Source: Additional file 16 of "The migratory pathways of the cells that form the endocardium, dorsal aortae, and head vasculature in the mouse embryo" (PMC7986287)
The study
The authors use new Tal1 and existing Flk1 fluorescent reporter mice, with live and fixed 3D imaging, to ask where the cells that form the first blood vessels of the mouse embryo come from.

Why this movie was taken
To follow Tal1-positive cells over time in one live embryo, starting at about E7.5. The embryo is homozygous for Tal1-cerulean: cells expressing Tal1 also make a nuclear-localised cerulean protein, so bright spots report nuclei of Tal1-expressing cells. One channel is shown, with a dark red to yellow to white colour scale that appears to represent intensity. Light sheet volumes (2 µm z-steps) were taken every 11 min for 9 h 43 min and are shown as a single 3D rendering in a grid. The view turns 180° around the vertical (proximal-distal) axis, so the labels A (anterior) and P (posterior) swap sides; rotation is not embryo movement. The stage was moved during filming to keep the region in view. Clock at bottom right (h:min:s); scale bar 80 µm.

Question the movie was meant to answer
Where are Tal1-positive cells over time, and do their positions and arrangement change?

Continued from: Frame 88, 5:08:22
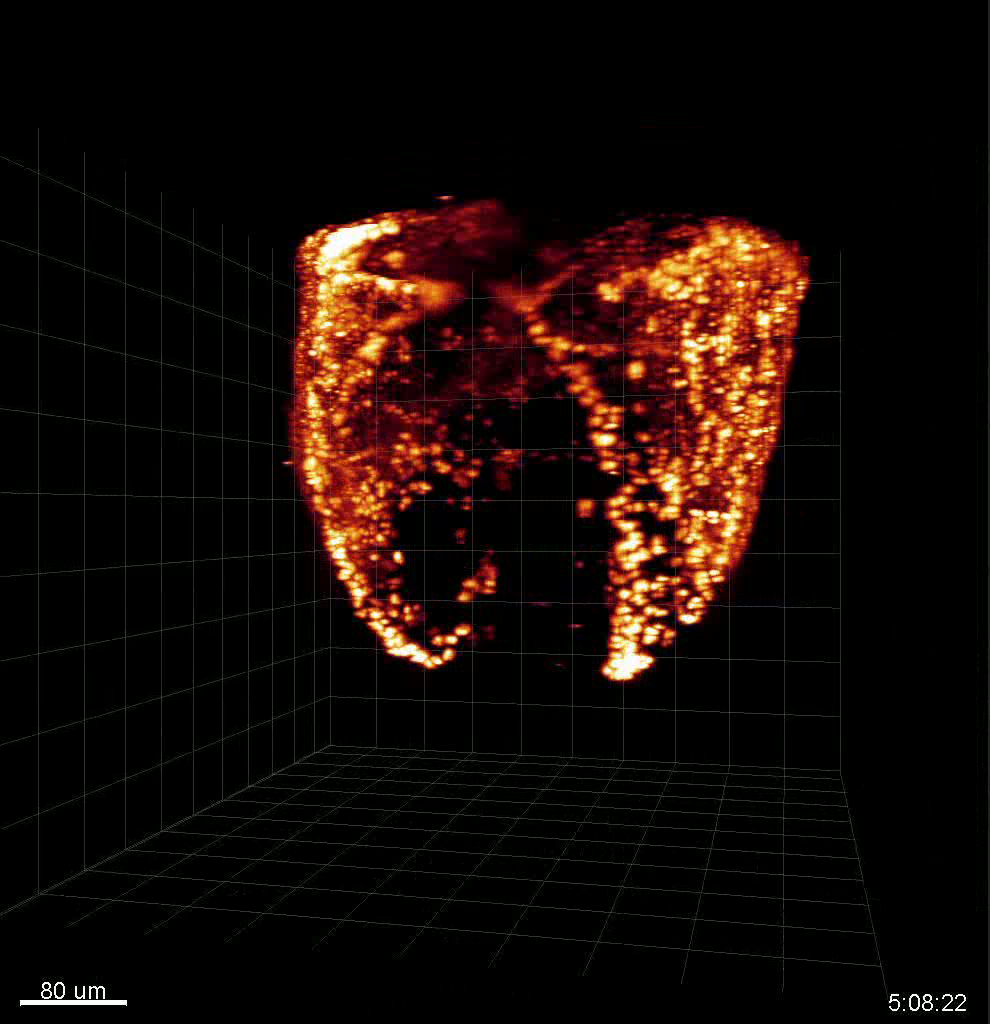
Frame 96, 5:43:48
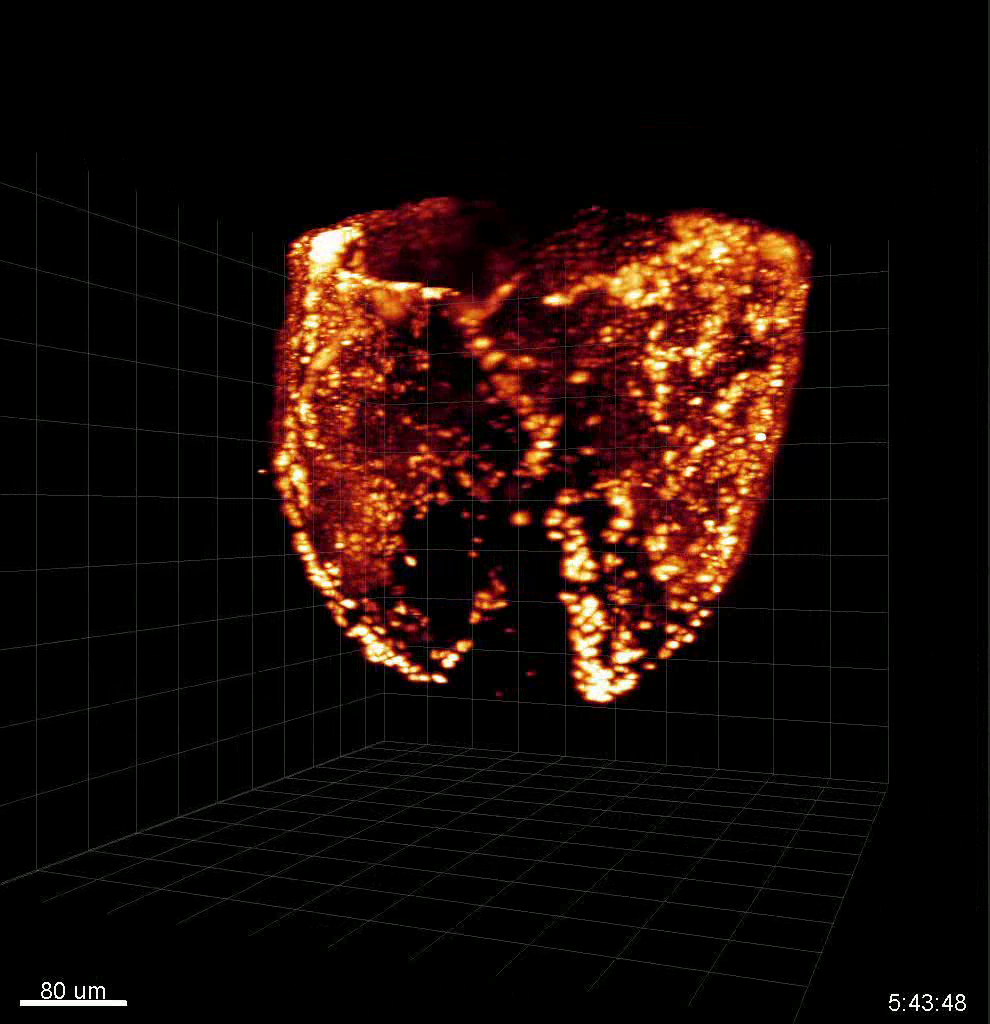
Tal1-positive cells on the lateral flank now look less like a uniform sheet. Nuclei there increasingly lie in short oblique rows separated by dark, cell-sized or larger gaps, as they also do in the distal part of the wing bearing the string. This is what angioblasts gathering into a primitive network would look like. The gaps could be unlabelled tissue rather than lumens, and the turning view also spreads this flank toward us, so some of the pattern may be newly exposed rather than newly formed.

The inner-border string persists for the whole interval, supporting real alignment. Its distal end now sits offset from the column below, beyond what a simple gap would give, so the two probably lie at different depths or are not yet joined. The sideways row from the string is visible for much of the interval, then becomes less distinct.

Both wing tips lie roughly 10–20 µm farther distally. The margin advances without a break in the authors' unrotated view of the same embryo too, where tracked cells travel down the flank toward it, so migration probably contributes here. Tissue growth or a small embryo shift could supply part of the displacement.

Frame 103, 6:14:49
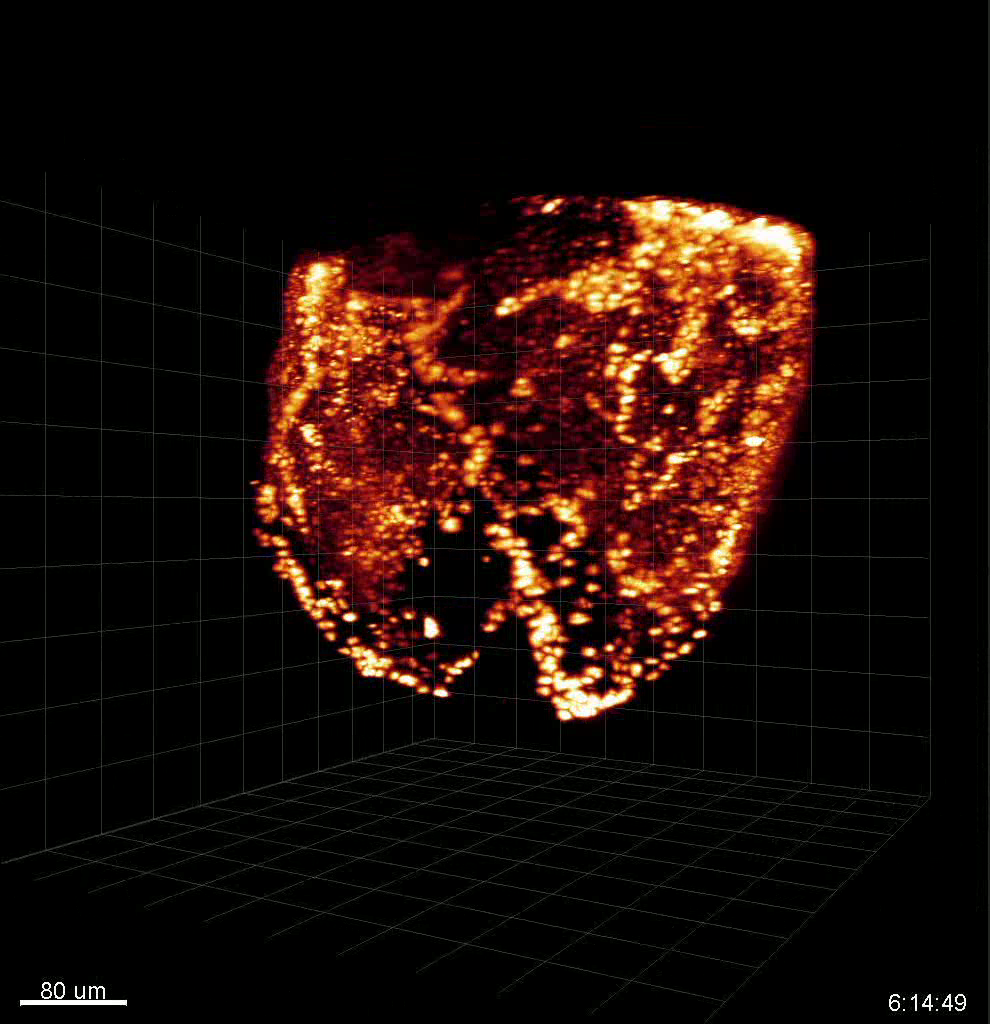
Tal1-positive cells along the inner border of one wing now form an almost continuous line from near the arch's apex to the wing tip, because nuclei bridge most of the gap between the string and the distal column. This probably reflects angioblasts joining separate rows into a longer cord. It weakens my earlier depth-offset explanation, although the turning view could still line up cells at different depths. The distal part of this border lies where the authors mark the dorsal aorta on the opposite flank of this embryo (Additional file 17), so it is probably one of the paired aortae forming.

The distal column also loosens from a thick band into a narrower chain, and nuclei beside its upper end outline a dark space several cells wide. On the lateral flank, short rows become clearer and partly interconnect. Together these look like the meshes of an early plexus, but the spaces are too wide to be read as lumens.

Both tips lie about 10 µm farther distally. The proximal glow redistributes abruptly in the last step, suggesting that the imaged volume shifted, so this one step cannot be credited to migration, although it continues the earlier trend. A very bright spot in the opposite wing comes and goes and should not be counted as a new Tal1 cell.

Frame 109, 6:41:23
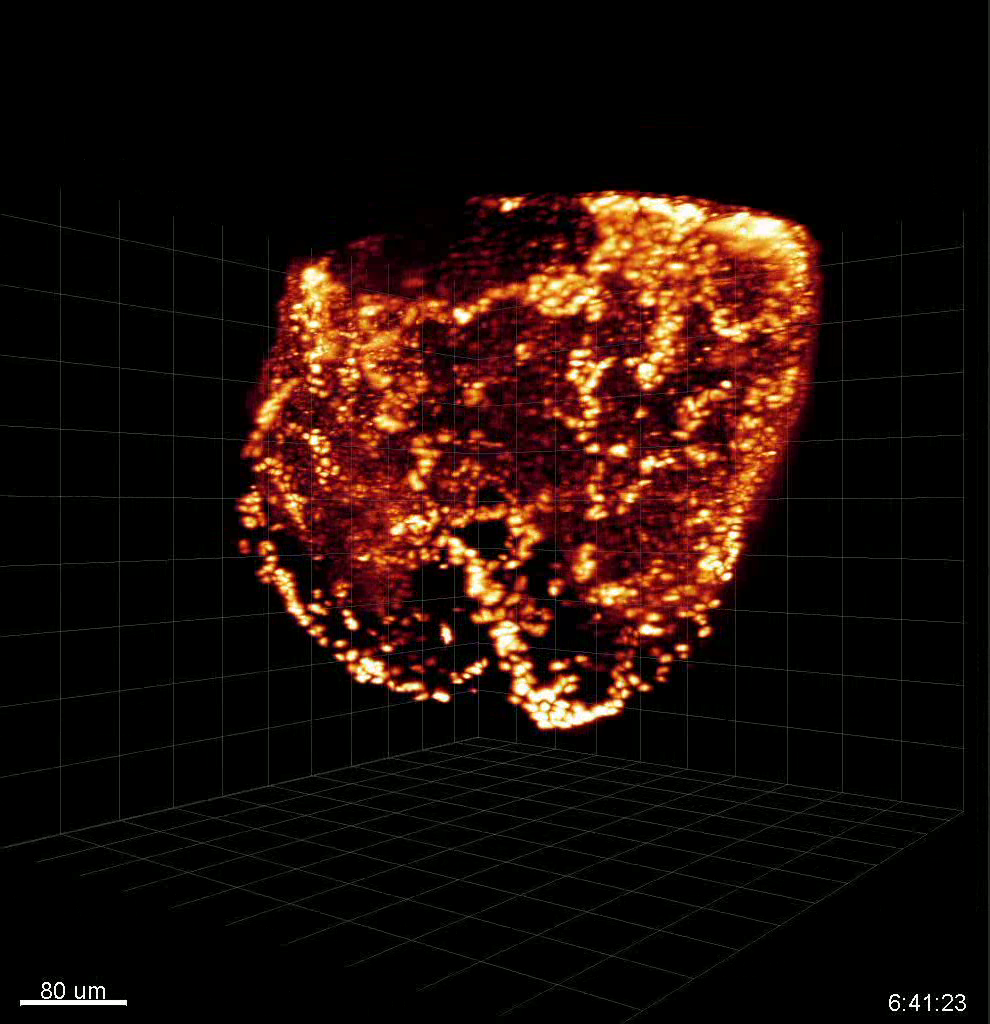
Tal1-positive cells in the distal wing are probably gathering into the borders of an early vascular plexus. The inner-border column is now a narrower, more continuous chain reaching the wing tip, and the dark space beside its upper end, roughly 30–40 µm across, is almost ringed by nuclei. The row across its proximal side appears abruptly with a new volume and then holds. That suggests cells closing a mesh, although the turning view could overlay cells from different depths, and the space is probably avascular tissue rather than lumen.

The string farther proximally has become broken and now points toward the opposite wing's patch instead of the column. The single long cord I inferred last time was therefore probably partly overlap. On the lateral flank, short rows persist with clearer gaps, supporting real clustering.

One tip lies less than 10 µm farther distally and the other hardly changes, so migration is not shown. The very bright spot in the opposite wing persists throughout, so I dismissed it too firmly; it could be a cell or debris.

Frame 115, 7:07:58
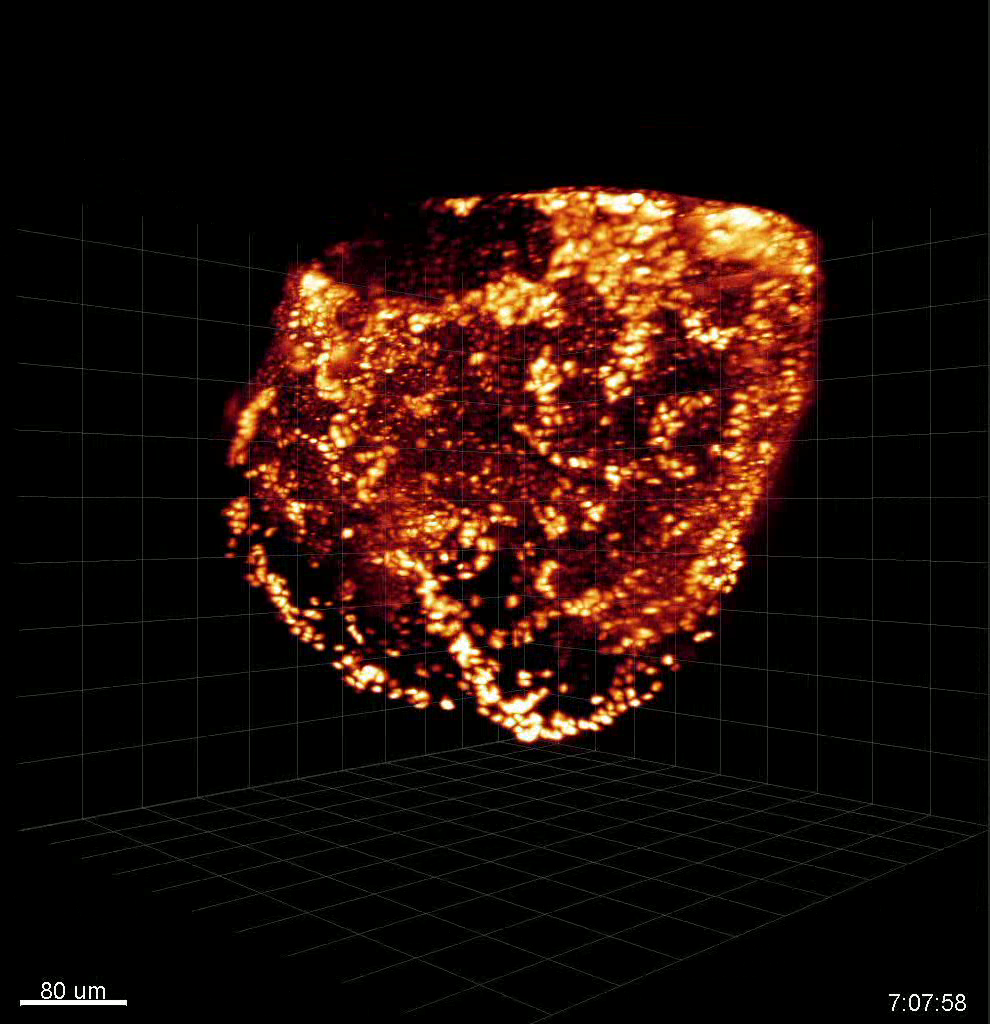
Tal1-positive cells in the distal wing are probably still remodelling into vascular cords. The inner-border chain remains continuous to the wing tip and becomes slimmer and straighter, while the packed nuclei at the tip spread into a thin arc that continues up the lateral edge. The persistence of this chain across several volumes and a turning view is good evidence for a real cord of angioblasts, though nuclei cannot show a lumen.

The small mesh beside its upper end does not last: its dark space narrows and its ring loosens into scattered nuclei. Just distally, a short branch off the chain gives way to a looser row reaching toward the lateral flank. Either cells are exchanging neighbours or rotation is separating layers that overlapped, so I was too quick to suggest a closing mesh.

On the flank, a fine oblique row appears midway and holds, suggesting further alignment. The tips lie only about 5–10 µm farther distally, which does not establish migration. The very bright spot in the opposite wing vanishes abruptly, favouring debris or a dying cell.

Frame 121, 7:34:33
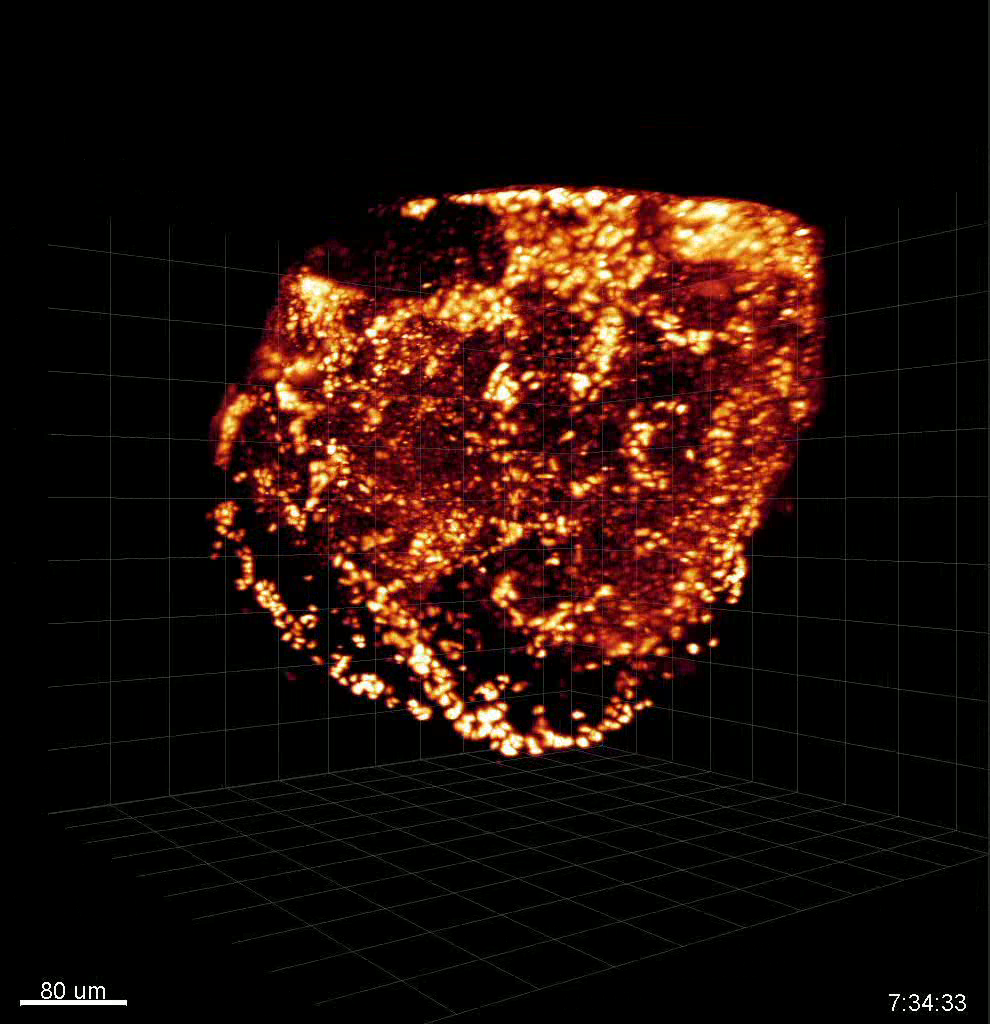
Tal1-positive cells in the distal wing keep a cord-like arrangement while neighbouring cells probably still shift position. The inner-border chain persists through new volumes and continued turning, running from the diffuse proximal patch to the wing tip. This supports a real angioblast cord, probably a forming dorsal aorta, though its upper part now looks looser, with individual nuclei more separated. A beaded line along the opposite wing's margin also holds. In the authors' fixed-angle side view of that flank (Additional file 17) the same margin is a compact row of nuclei, so it is probably the paired counterpart rather than only a sheet seen edge-on.

Lateral to the chain, the remains of the small mesh give way to a dark gap, and nuclei on its far side now form a clearer hook-shaped row. This probably reflects local regrouping, with some contribution from the changing angle. The fine oblique flank row breaks into scattered nuclei, so I read it too readily as further alignment.

The tip lies about 10 µm farther distally, in step with the sustained advance of the margin. Single cells cannot be followed in this rendering. A bright spot beside the chain is transient and should not be counted as a new Tal1 cell.

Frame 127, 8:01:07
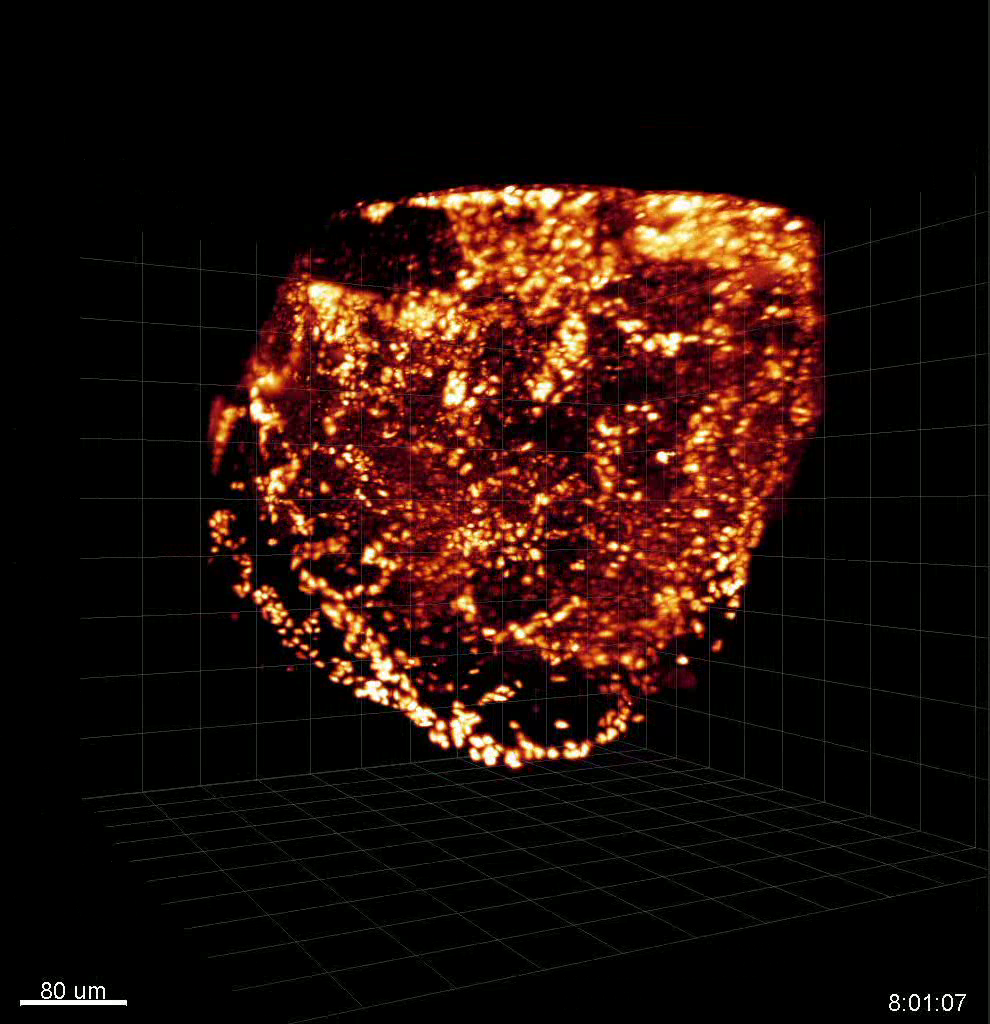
Tal1-positive cells in the distal wing keep their cord-like border, while the smaller groupings beside it continue to change. The inner-border chain stays beaded and continuous through new volumes, and at the tip it runs into an arc of single nuclei climbing the lateral edge, so the wing's outline still looks like a probable angioblast cord around sparsely labelled tissue. The chain and the opposite wing's margin now nearly meet distally, but the turning view closes the midline gap between them and this is not evidence of fusion.

The hook-shaped row loses its curved end abruptly with a new volume, leaving a short oblique row, so I gave that hook too much weight. Cells probably regrouped, or layers separated in projection. More proximally on the flank, two compact clusters and a vertical row beside dark gaps persist, making them better candidates for stable network elements.

The tip lies less than 10 µm farther distally. No stream can be picked out from the proximal domain at this angle, but the authors' tracks on the opposite flank show cells still moving distally into the border row at this stage, so incoming cells may be feeding the cord.

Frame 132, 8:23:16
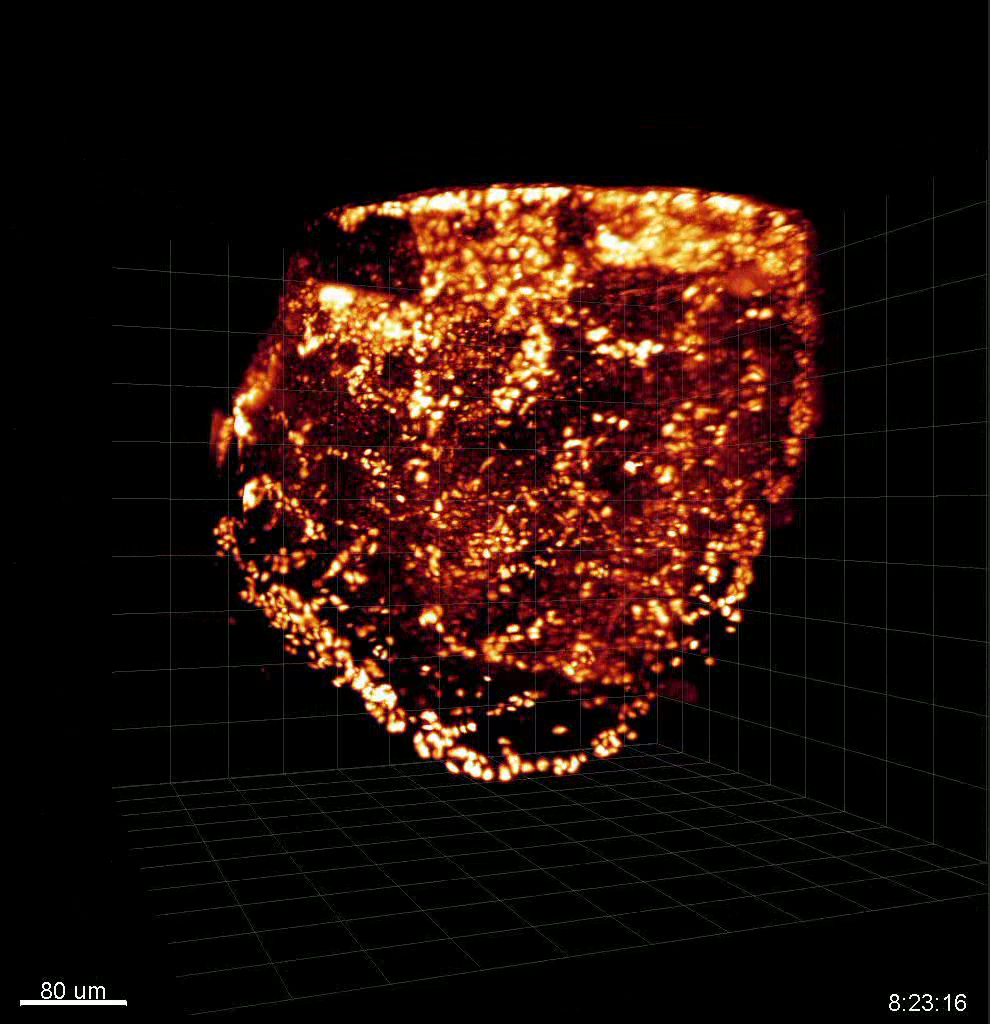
Tal1-positive cells keep their main cord-like border around the distal wing, while smaller alignments on the flank continue to loosen and regroup. The tip arc remains a beaded line of nuclei through successive volumes, and the short oblique row inside it also persists, so both are good candidates for angioblast alignments. The inner-border chain and the opposite wing's margin now overlap into one thick band, but the turning view superimposes them, so this does not show vessels fusing or cells crossing the midline.

More proximally, the elongated cluster on the flank keeps its form, as does a short transverse cluster beside it. The smaller cluster loosens, and the vertical row breaks into scattered nuclei as new volumes appear, so I was too quick to call that row a stable network element. Neighbour exchange is probable, although separation of overlapping layers could contribute.

The tip lies about 10 µm farther distally, keeping up the advance of the margin. Overlap of the two flanks hides any cells travelling between the proximal domain and the border.

